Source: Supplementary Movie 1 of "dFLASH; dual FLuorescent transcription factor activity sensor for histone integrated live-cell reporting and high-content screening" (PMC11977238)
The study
The authors build a two-colour fluorescent reporter, inserted into the genome by lentivirus, to follow transcription factor activity in living cells. This version carries an enhancer that responds to hypoxia inducible factor (HIF).

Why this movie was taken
To follow the reporter in single cells at finer time resolution than the 2-hourly population imaging. The cells are a clonal human HEK293T line (mcdFLASH-HIF). According to the methods, 0.5 mM DMOG, a hypoxia mimetic that inhibits the hydroxylases restraining HIF-1α, was added immediately before imaging. Magenta is nuclear Tomato, driven by the HIF-responsive enhancer; green is nuclear EGFP, driven by a separate constitutive promoter and intended as an internal control. Both proteins carry nuclear localisation signals. Single panel, spinning disk confocal, 40x objective, maximum projection of a stack of about 30 µm. One frame every 15 min for about 48 h; the clock at top left is in hours:minutes. Scale bar 10 µm.

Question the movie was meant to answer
How do the Tomato and EGFP signals behave over time in individual cells after DMOG is added, and how much do cells differ from one another?

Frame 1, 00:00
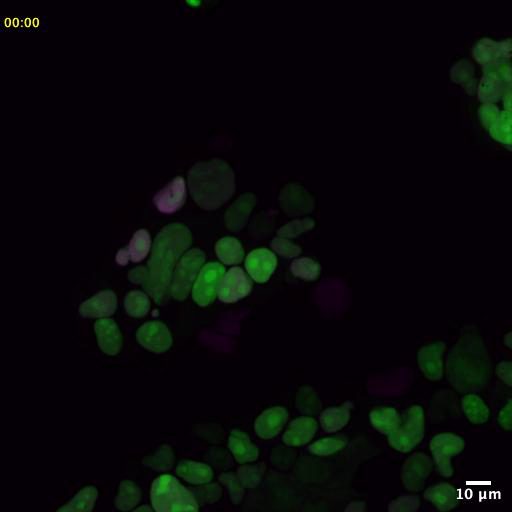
These HEK293T cells carry a genomic readout of their oxygen-sensing pathway. In oxygenated cells, prolyl hydroxylases (PHDs) mark HIF-1α for VHL-dependent degradation, and FIH hydroxylates the remainder, blocking coactivator recruitment. Both use 2-oxoglutarate, which DMOG mimics, so HIF-1α should now accumulate, pair with ARNT and drive nuclear Tomato from the HIF enhancer. Tomato must still be transcribed, translated, folded and imported, so it should trail HIF activation by hours and, if stable, report accumulated output rather than instantaneous activity. EGFP, on its constitutive promoter, is meant to show whether a change is HIF-specific.

The cells are essentially at baseline: EGFP dominates most nuclei, often with bright, nucleolus-like spots, probably because the basic localisation signal favours nucleolar binding. EGFP already varies widely among these clonal cells, so a shared integration has not equalised expression; cell cycle, ploidy or silencing could contribute. Some nuclei are very large or lobed, and a few have small bodies beside them resembling micronuclei or blebs.

A few nuclei at the edge of the central colony already contain clear Tomato, and several faint ones show Tomato with almost no EGFP. That protein must predate DMOG, probably reflecting basal HIF activity or enhancer leakiness, so each cell needs its own baseline.

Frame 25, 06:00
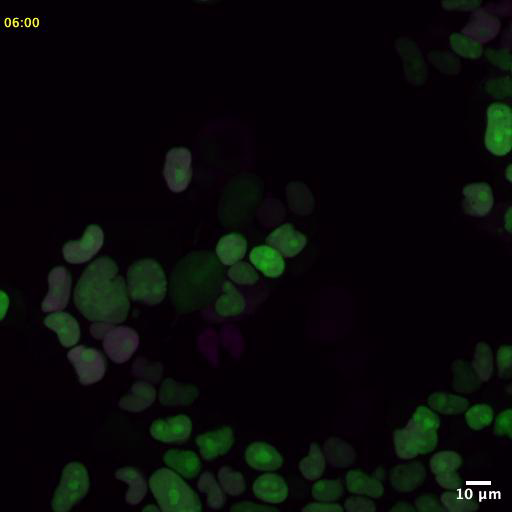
The reporter is beginning to respond, but patchily. At the outer edge of the central colony, nuclei that were EGFP-dominated gain Tomato, most clearly from about 4 h. This lag fits HIF-1α stabilisation followed by Tomato synthesis and maturation, though without an untreated comparison DMOG cannot be credited for each cell. Many neighbours show little Tomato, and the nucleus richest in Tomato at the start loses about a quarter of its intensity as it enlarges, so a high starting level does not predict an early response.

Division also reshapes the signal. One central cell's compact nucleus gives way by 4 h to a large, dim, cell-wide signal, then two smaller nuclei occupy its place by 6 h: nuclear-envelope breakdown releases the reporters, and daughters re-import them. The adjacent cell dispersed later and remains so. Such dimming is dilution, not promoter shutdown. Some of the "very large nuclei" noted at 00:00 were therefore probably mitotic cells, whereas the giant lobed nucleus persists and is truly large.

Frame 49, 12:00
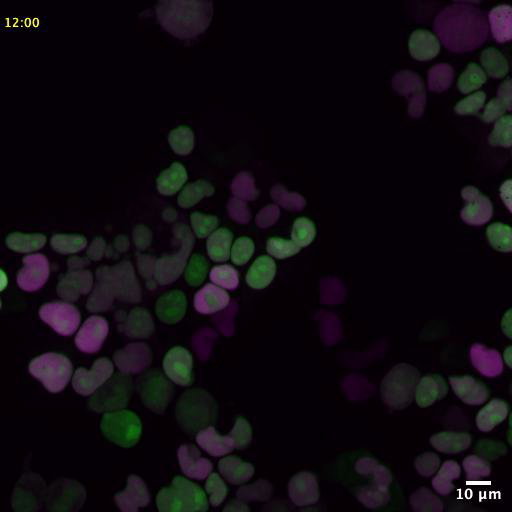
HIF output is now accumulating across much of the population: the share of nuclei with more Tomato than EGFP signal rises from a few per cent at 06:00 to about half. Tomato keeps climbing in the central colony's outer-edge nuclei, most of which are Tomato-dominated by 12 h, as continued synthesis of a long-lived protein would explain. The response remains uneven: the two daughters of the cell dispersed at 06:00 still look mostly EGFP, whereas an almost EGFP-negative cell divides and both its daughters gain Tomato. Tomato therefore does not simply follow EGFP level, and low EGFP does not mean an inactive HIF reporter.

The giant lobed nucleus and its large neighbour press together, and at 09:15 EGFP leaks into one cytoplasm surrounding both while Tomato still marks each nucleus, so they belong to one binucleate, probably polyploid cell. By 09:30 the whole cell is dim and round; it splits by about 11 h, and by 12 h a crowd of unequal nuclei fills that area. This suggests multipolar mitosis, with extra centrosomes and scattered chromosomes a likely cause, though how many cells formed is unclear. A second cell with two touching nuclei, at the lower edge, leaks EGFP the same way at 12:00.

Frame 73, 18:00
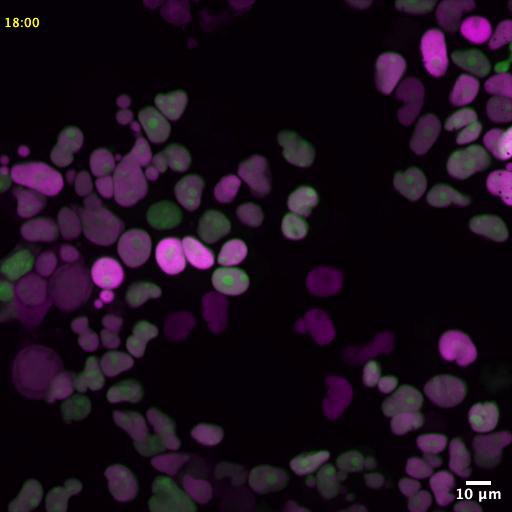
HIF-driven Tomato output has now become the prevailing state: about nine nuclei in ten carry more Tomato than EGFP signal, up from half at 12:00. An adjacent pair in the central colony brightens steadily without dividing, its Tomato roughly doubling, as expected if a durable protein accumulates while HIF stays active. A close neighbour in the same medium remains EGFP-dominated, although its Tomato also begins to rise from about 16 h, so response strength is cell-intrinsic, probably set by HIF level, integration-site chromatin or cell state. EGFP falls slightly in the typical nucleus but rises in that bright pair, so the shift to Tomato there is not loss of the control.

Several strong responders at the outer edge enter mitosis from about 15 h and their Tomato disperses; one stays rounded from 16 to 18 h. A cell above the colony, rounded since about 11 h, loses most of its EGFP by 17 h while its Tomato rises, so EGFP is lost faster than it is replaced when mitosis silences transcription. It then breaks up into blebbing, unequal bodies, through faulty division or death. The lower-edge binucleate cell divided at about 12:30, and its products rebuilt many unequal small nuclei, taking up EGFP before Tomato. Micronucleus-like bodies beside one nucleus brighten with it, so their envelopes probably still support import.

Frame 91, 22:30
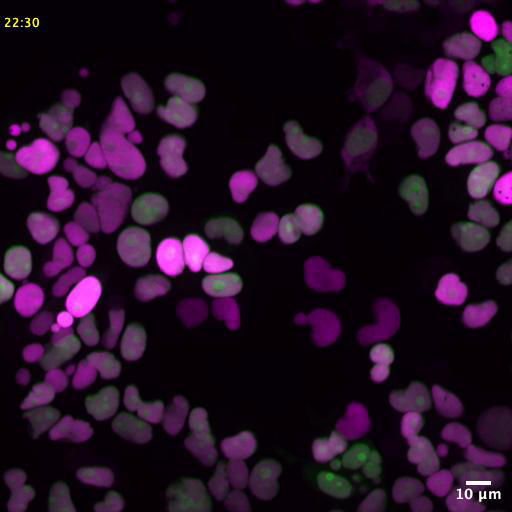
The HIF response keeps spreading, and some cells that looked unresponsive were only slow. The neighbour described at 18:00 as EGFP-dominated more than doubles its Tomato, climbing gradually until the two signals are about equal at 22:30, while its EGFP does not fall. Its shift is therefore real Tomato gain, and cells in the clone differ in onset as well as strength. The brightest nucleus and its micronucleus-like satellites keep gaining Tomato, so accumulation has not plateaued there.

Mitotic timing and outcome also vary. A strongly Tomato-positive cell in the lower right is round by 18:30, has split by 19:00 and has two Tomato-rich nuclei by 22:30. The outer-edge cell rounded since 16:00 leaves that state at about 19:00 as a cluster of several unequal small nuclei, suggesting multipolar or faulty division. The cell beside the brightest nucleus, dispersed since 17:30, stays so until about 21 h, suggesting a mitotic delay. Another cell divides between 21:00 and 21:45. At 22:30 its respreading daughters have EGFP-weighted nuclei but Tomato lingering in their cytoplasm, probably because Tomato is re-imported more slowly, perhaps as a larger protein. Just after division, nuclear Tomato alone would thus underestimate HIF output, even relative to EGFP.

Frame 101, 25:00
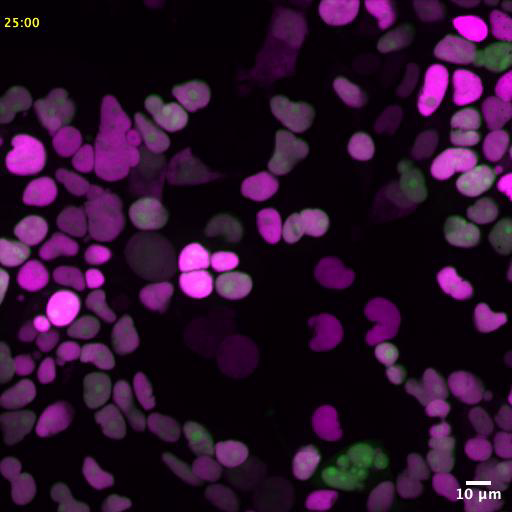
Mitosis now dominates the visible changes, and it lets the two reporters reveal their different transport. A cell right of the giant Tomato-rich nuclei still holds Tomato in its nucleus at 23:45, while EGFP already spreads into its cytoplasm. By 24:15 both fill the rounded cell, by 24:30 two daughters have separated, and at 25:00 they respread with Tomato lingering in the cytoplasm. EGFP thus seems to escape first as the nuclear envelope becomes leaky and return first afterward, as expected if Tomato is the larger protein. The daughters described at 22:30 support this: their nuclei become Tomato-rich by 25:00, so cytoplasmic Tomato was probably awaiting import.

Two neighbouring EGFP-poor cells, possibly sisters, disperse their Tomato almost together by 24:15. A large central nucleus also disperses then, and its cell remains undivided.

Response differences persist. The brightest cluster rearranges without dividing. In contrast, the many-bodied nuclei left by the binucleate division at about 12:30 grow richer in EGFP while their Tomato stays low and almost flat, so in this cell it is the control that climbs. Damage from that mitosis may have impaired its HIF response or its Tomato import.

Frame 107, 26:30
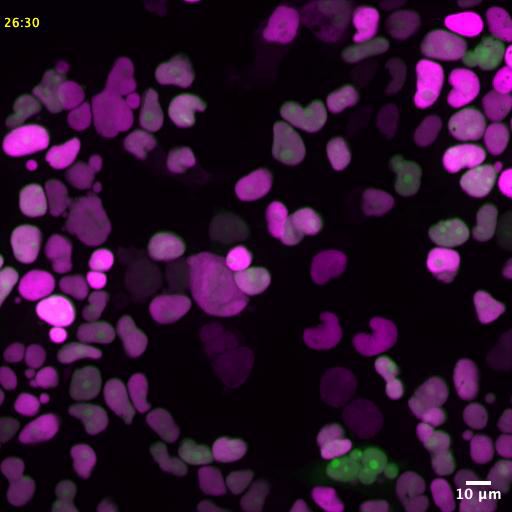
Two of the brightest HIF responders now turn out to be nuclei of probably one cell, entering mitosis together. The touching Tomato-rich pair in the central cluster stays intact through 25:45. By 26:00 Tomato fills one large, continuous cell, with a compact remnant that is gone by 26:30. Such synchrony fits a binucleate cell, left by failed cytokinesis or fusion, whose shared cytoplasm exposes both nuclei to the same mitotic kinase activity. They should therefore be counted as one responder, not two. Their immediate neighbours keep sharp nuclei, so they are separate cells. The dispersed Tomato stays bright despite dilution, reflecting the large stored pool.

Ordinary divisions vary in pace. The large cell dispersed since 24:15 elongates from 26:00 and splits by 26:30, whereas an EGFP-poor cell goes from intact nucleus at 25:15 to two daughters by 26:30.

The daughters respreading at 25:00 now concentrate Tomato in their nuclei, supporting delayed re-import over roughly two hours. The EGFP-rich cell with fragmented nuclei keeps its Tomato low.

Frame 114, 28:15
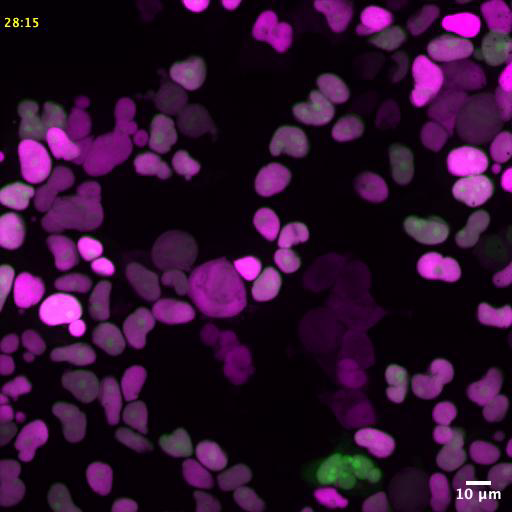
A family-like group of EGFP-poor cells now divides almost in step. Three neighbours keep intact Tomato nuclei at 27:00, all disperse by 27:30, and by 28:15 a crowd of smaller, dim cells largely replaces them. Close relatives often share cell-cycle phase, so they probably inherited low EGFP as well as timing. Their Tomato dims through release and dilution, while the adjacent pair, dispersed at 26:30, is already regaining nuclear signal.

One mixed nucleus beside the giant cell repeats the transport order: EGFP leaks into its cytoplasm at 26:45 while Tomato remains nuclear, then both fill the cell by 27:00. It is still undivided at 28:15. A strong responder in the upper colony releases its Tomato by 26:45, a bright nucleolus-like spot fading last, and splits by 28:00; its mixed neighbour disperses at 27:15 and is still round.

The presumed binucleate cell also remains undivided more than two hours after breakdown. Dark curved bands inside it could be condensed chromosomes excluding Tomato, and the delay fits difficulty aligning a polyploid chromosome set. The EGFP-rich fragmented cell still gains EGFP but hardly any Tomato.

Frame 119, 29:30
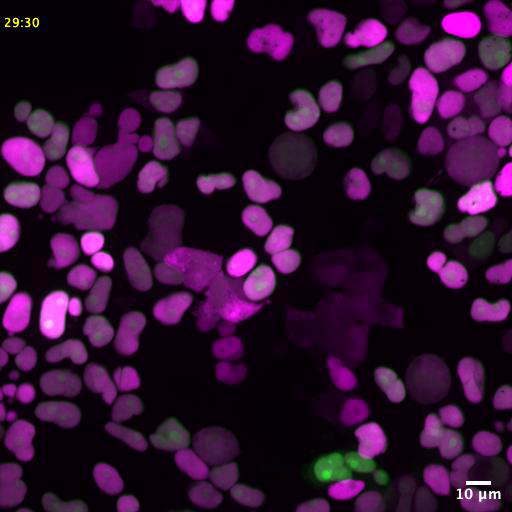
The giant, presumably binucleate cell finally divides, after about three hours in mitosis. At 28:45 it is still round, with a dark closed loop inside that is probably chromosomes excluding Tomato. By 29:00 it has split into at least two, possibly three, parts with vigorously blebbing outer ends, as expected when the actomyosin cortex contracts during cytokinesis. The parts respread within 15 minutes but have not clearly refilled nuclei, so their Tomato pool is being partitioned and awaits import. A multipolar division seems likely.

Elsewhere, further nuclei disperse. In one strong responder, bright nucleolus-like spots outlast the nucleoplasmic signal at 29:00 and vanish by 29:15, suggesting that nucleolar-bound reporter is released last. The upper-colony daughters separated at 28:00 have Tomato-rich nuclei by 29:00, an unusually fast recovery, and their mixed neighbour has split by 28:45. Much of the EGFP-poor family remains respread and dim.

The EGFP-rich fragmented cell still has little Tomato. Its bodies look smooth, with nucleolus-like spots, and keep gaining EGFP, so abnormal nuclei rebuilt after faulty mitosis now seem likelier than a dying cell.

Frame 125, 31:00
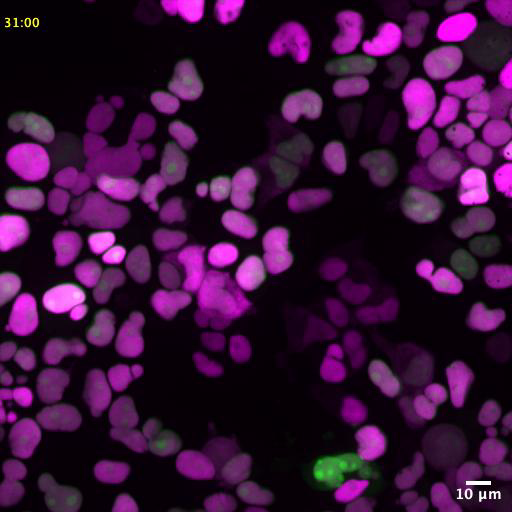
The giant cell's products now show directly why Tomato lags after mitosis. By 29:45 one has rebuilt a large nucleus that excludes Tomato, while its cytoplasm forms a bright surrounding rim. That nucleus already looks EGFP-weighted, so its envelope is sealed and importing, but Tomato enters more slowly. Nuclear Tomato matches the cytoplasm by about 30:45 and slightly exceeds it by 31:00, whereas the sister nucleus refills from about 30:15. Only two large nuclei are clear, so the multipolar division suggested at 29:30 now looks less likely.

Ordinary divisions repeat this sequence: the round cell in the upper colony splits by 30:00, and at 31:00 its EGFP-weighted daughter nuclei sit in Tomato-containing cytoplasm. The EGFP-poor family is finally re-concentrating Tomato, so its dimness was mainly release and dilution, not lost HIF activity.

The EGFP-rich fragmented cell crowds its nuclear bodies together and keeps its EGFP, with Tomato still low, so nothing here shows rupture or death. Another EGFP-rich, lobed nucleus at the upper-right edge has meanwhile turned mixed and enters mitosis by 31:00, so abnormal nuclear shape alone does not block the response or the cycle.

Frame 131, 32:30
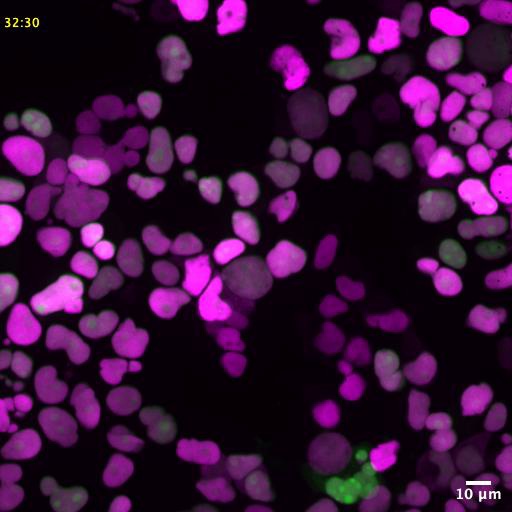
The giant cell's two products complete nuclear rebuilding: both huge nuclei are sharply Tomato-rich by 32:30 and little Tomato remains around them. Recovery has therefore taken about three hours since division, so this pair supports two large daughters, and the brightness returning reflects recovered protein at least as much as new HIF output. The EGFP-poor family and the upper-colony daughters also clear their cytoplasm as Tomato returns to nuclei.

Other cells start the cycle. An upper-colony nucleus disperses by 31:30 and its cell is still undivided an hour later. Two more disperse by 32:15, one beside the giant daughters and one beside the fragmented EGFP cell. In the lower right, a round cell divides by about 31:45, and one daughter's nucleus still excludes Tomato at 32:30.

The EGFP-rich cell spreads its crowded nuclear bodies apart again. They have been separate units since about 15 h and lose no EGFP, so this is rearrangement inside a living, multinucleated cell rather than fresh fragmentation. One of the brightest nuclei turns abruptly angular after 32:15 while retaining its signal, probably through deformation.

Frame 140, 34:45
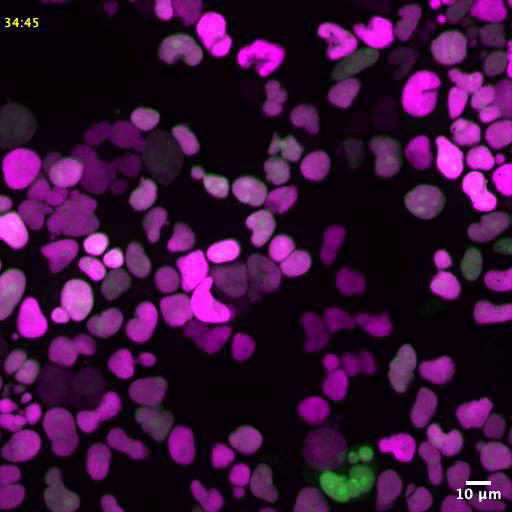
Cells now run mitosis at very different paces under the same DMOG exposure. The round upper-colony cell divides by about 32:45, and its daughters already have Tomato-containing nuclei by 34:45. A cell in the left colony disperses by 33:00 and separates by 34:15, whereas the cell beside the giant daughters takes about two and a half hours. The one beside the EGFP-rich fragmented cell is still round, suggesting mitotic delay. Two EGFP-weighted nuclei in the upper left disperse only at the end, one within 15 minutes, as expected for abrupt nuclear-envelope breakdown.

One strong responder dies instead. Its nucleus, among the brightest at the upper-right edge, is intact at 33:45 but by 34:00 has broken into compact, Tomato-filled pieces that scatter by 34:30. Fragments that retain nuclear protein fit apoptosis, not envelope breakdown.

A bright lobed nucleus in the left colony rounds up while staying Tomato-rich, with a small satellite beside it again. This is interphase reshaping rather than division; the satellite may be a pinched-off lobe or the body it has long carried. The huge pair also keeps its Tomato.

The EGFP-rich cell keeps its EGFP and its low Tomato.

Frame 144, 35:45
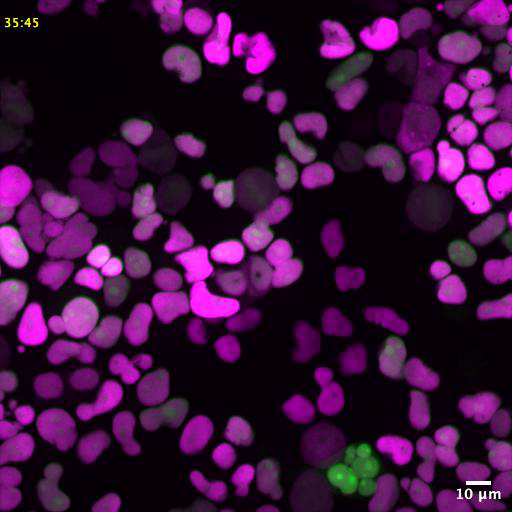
Large nuclear size alone does not condemn these cells to slow mitosis. In the upper-right colony, a strong responder with a large, cleft nucleus releases its Tomato by 35:00, is round at 35:15 and has split by 35:30, probably because its spindle checkpoint was satisfied quickly. At 35:45 its broad daughters remain filled with Tomato awaiting import. The two EGFP-weighted cells dispersed at 34:45 also divide by 35:45, whereas the round cell beside the EGFP-rich fragmented cell remains undivided after more than three hours, strengthening the case for mitotic delay.

Import recovery varies too. The daughters separated in the left colony at 34:15 have Tomato-filled nuclei by about 35:15, one hour rather than the two to three seen in some earlier divisions. In contrast, those beside the brightest central nuclei are still EGFP-weighted within Tomato-containing cytoplasm at 35:45.

Two mixed nuclei disperse by 35:00 and stay undivided, and another disperses at the bottom by 35:45. The EGFP-rich cell still holds little Tomato.

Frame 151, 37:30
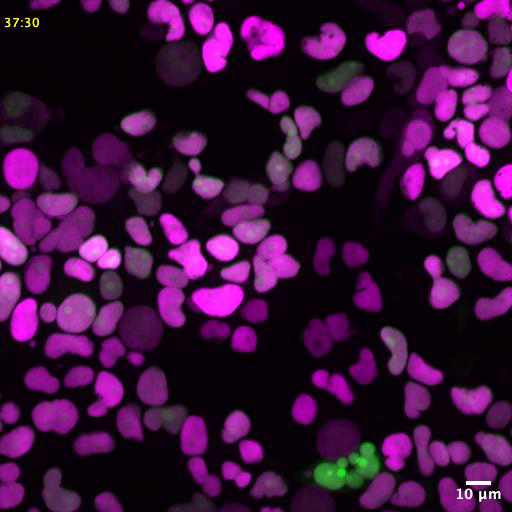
The cells that divided around 35:30 are rebuilding import-competent nuclei. In the upper-right colony, the large responder's daughters concentrate Tomato into nuclei by 37:30, while some still rims the lower one; two hours of recovery again fits slow import rather than renewed HIF activation. The daughters beside the brightest central nuclei also become Tomato-rich. By contrast, the upper-left daughters rebuild EGFP-weighted nuclei within faint Tomato-containing cytoplasm, so their low nuclear Tomato is provisional.

Two rounded cells, one in the upper centre and one at the right colony's lower edge, divide by about 36:30, but the cell beside the EGFP-rich cell remains round after more than five hours, making prolonged mitotic arrest likely. It has lost about three quarters of its EGFP but little Tomato, so EGFP is lost quickly once mitosis silences its synthesis, and the ratio of the two reporters drifts with cell-cycle state. Two fresh nuclei disperse by 37:00; in the left-central one, nucleolus-like spots outlast the nucleoplasmic signal and vanish by 37:15, supporting late release of nucleolar-bound reporter.

The bright left-colony nucleus with a satellite, now smooth and round, has lost about a quarter of its Tomato since 34:45 without dispersing, an early sign that its cell is failing or swelling.

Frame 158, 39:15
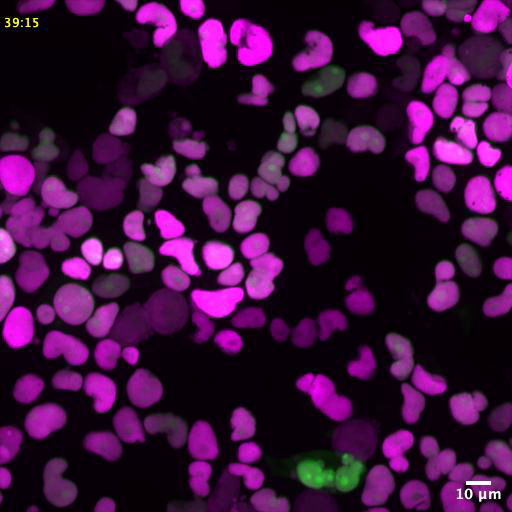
Three recent divisions now finish delayed Tomato import. In the upper centre and at the right colony's lower edge, EGFP-weighted daughters of the cells divided around 36:30 become Tomato-rich by 39:15, while the large responder's daughters clear the remaining cytoplasmic Tomato. The upper-left pair also clears its cytoplasm, yet its nuclei stay weak and mixed, so their low Tomato probably reflects limited protein as well as import delay. An EGFP-rich interphase nucleus in the upper colony also remains Tomato-poor, at less than half the typical level, without dividing, supporting persistent response differences.

Not every daughter survives. A small, weakly labelled cell, probably one product of the EGFP-weighted division at about 35:45, has become a shrunken sphere with debris around it by 38:00, and compact Tomato spots appear in it by 39:15, suggesting death soon after division.

Mitosis continues: an upper-left cell separates by 38:30 and rebuilds EGFP-weighted daughter nuclei amid Tomato. A nucleus beside the left-central mitotic cell disperses by 38:00, another in the upper-right colony by 38:30. The round cell beside the EGFP-rich cell is still undivided after about seven hours. That EGFP-rich cell spreads a tapered, EGFP-containing cytoplasm around its nuclear bodies, so it is still membrane-bound and adherent, with leaky, abnormal nuclei.

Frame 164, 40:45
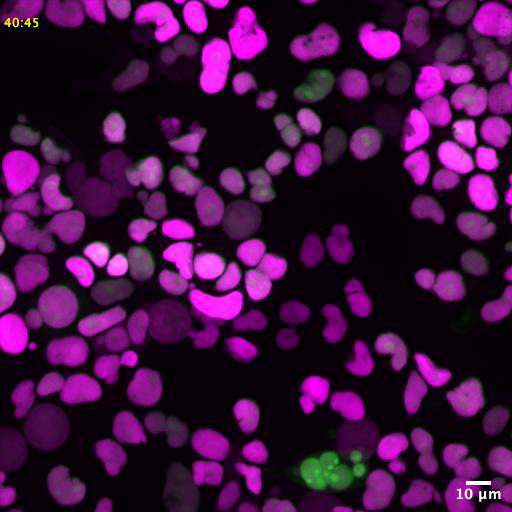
One interphase nucleus is repeatedly pulled apart rather than divided. In the upper centre, a nucleus rebuilt after the division at about 32:45 was single at 34:00, drew out into two lobes joined by a strand by 35:30, then came back together. Its two Tomato-filled lobes now move apart again, with a thin strand between them at 40:00–40:30 and only a trace by 40:45. Neither loses Tomato, so no envelope breakdown accompanies this. A chromatin bridge left by that mitosis, stretched by cell movement, would explain it, though simple lobe reshaping remains possible.

True mitotic entry looks different: a central nucleus intact at 40:15 fills its whole rounded cell by 40:30, and further nuclei disperse in the lower left. The upper-left daughters largely clear their cytoplasmic Tomato about two hours after separating, again fitting slow import. The left-central cell dispersed by 37:00 flattens and rebuilds nuclei from about 40:00, while its neighbour dispersed at 38:00 stays round. The round cell beside the EGFP-rich cell remains undivided after about 8.5 hours.

That EGFP-rich cell only rearranges: its bodies separate slightly, its cytoplasm is less spread, and its total EGFP stays nearly unchanged.

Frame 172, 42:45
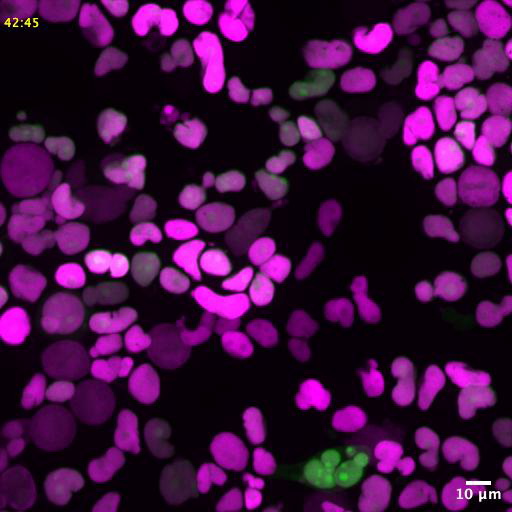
The long-arrested cell beside the EGFP-rich cell finally leaves its rounded state. Dispersed since about 32:15, it stays round through 42:00, then flattens by 42:30 without clearly resolved daughters. After about ten hours, mitotic slippage is likely: in other cells, slow cyclin B1 loss ends a prolonged mitosis without division and leaves a tetraploid cell [PMC3006339]. Tomato has not yet refilled a nucleus, so a hidden division remains possible.

The central cell dispersed at 40:30 also elongates late, but its division is not yet clear, and the left-central cell dispersed at 38:00 is still round. Many others enter mitosis: a strong responder at the left edge disperses by 41:30, two lower-left neighbours by 41:45, and a bright right-colony nucleus by 42:15. A mixed upper-central nucleus releases its reporters from 41:00 and remains undivided. Strong HIF output therefore still permits mitotic entry.

The EGFP-rich cell again spreads a tapered cytoplasm and has lost no EGFP, so it is not lysing. The EGFP-rich upper nucleus stays Tomato-poor.

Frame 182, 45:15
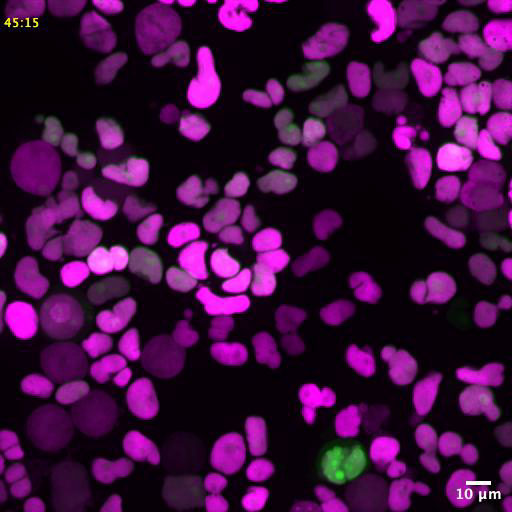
Mitotic duration and outcome remain major sources of cell-to-cell variation, even late in DMOG. The central cell dispersed since 40:30 separates by about 43:00, and its daughters have clear Tomato nuclei by 44:30. The right-colony strong responder shows a dark band excluding Tomato, probably its metaphase plate, from 42:45 and splits by 43:45; its daughter nuclei still exclude Tomato at 44:30. By contrast, the left-edge responder, the cell dispersed at 38:00 and several lower-left neighbours stay round, suggesting delay. A curved, Tomato-rich nucleus at the upper left keeps its signal until 44:15 and disperses by 44:30.

The cell freed from long arrest shows several dim nuclear lobes by 44:00, as expected if micronuclei form around unsegregated chromosomes after slippage, but it then shrinks into a small cluster by 45:15, so it may be dying.

The EGFP-rich cell withdraws its tapered cytoplasm by 44:30 and becomes round, with crowded nuclear bodies and Tomato still low, so it is probably detaching or preparing to divide or die. At the right colony's edge, a bright nucleus breaks into compact Tomato-filled pieces between 44:45 and 45:15, suggesting apoptotic fragmentation rather than mitosis.

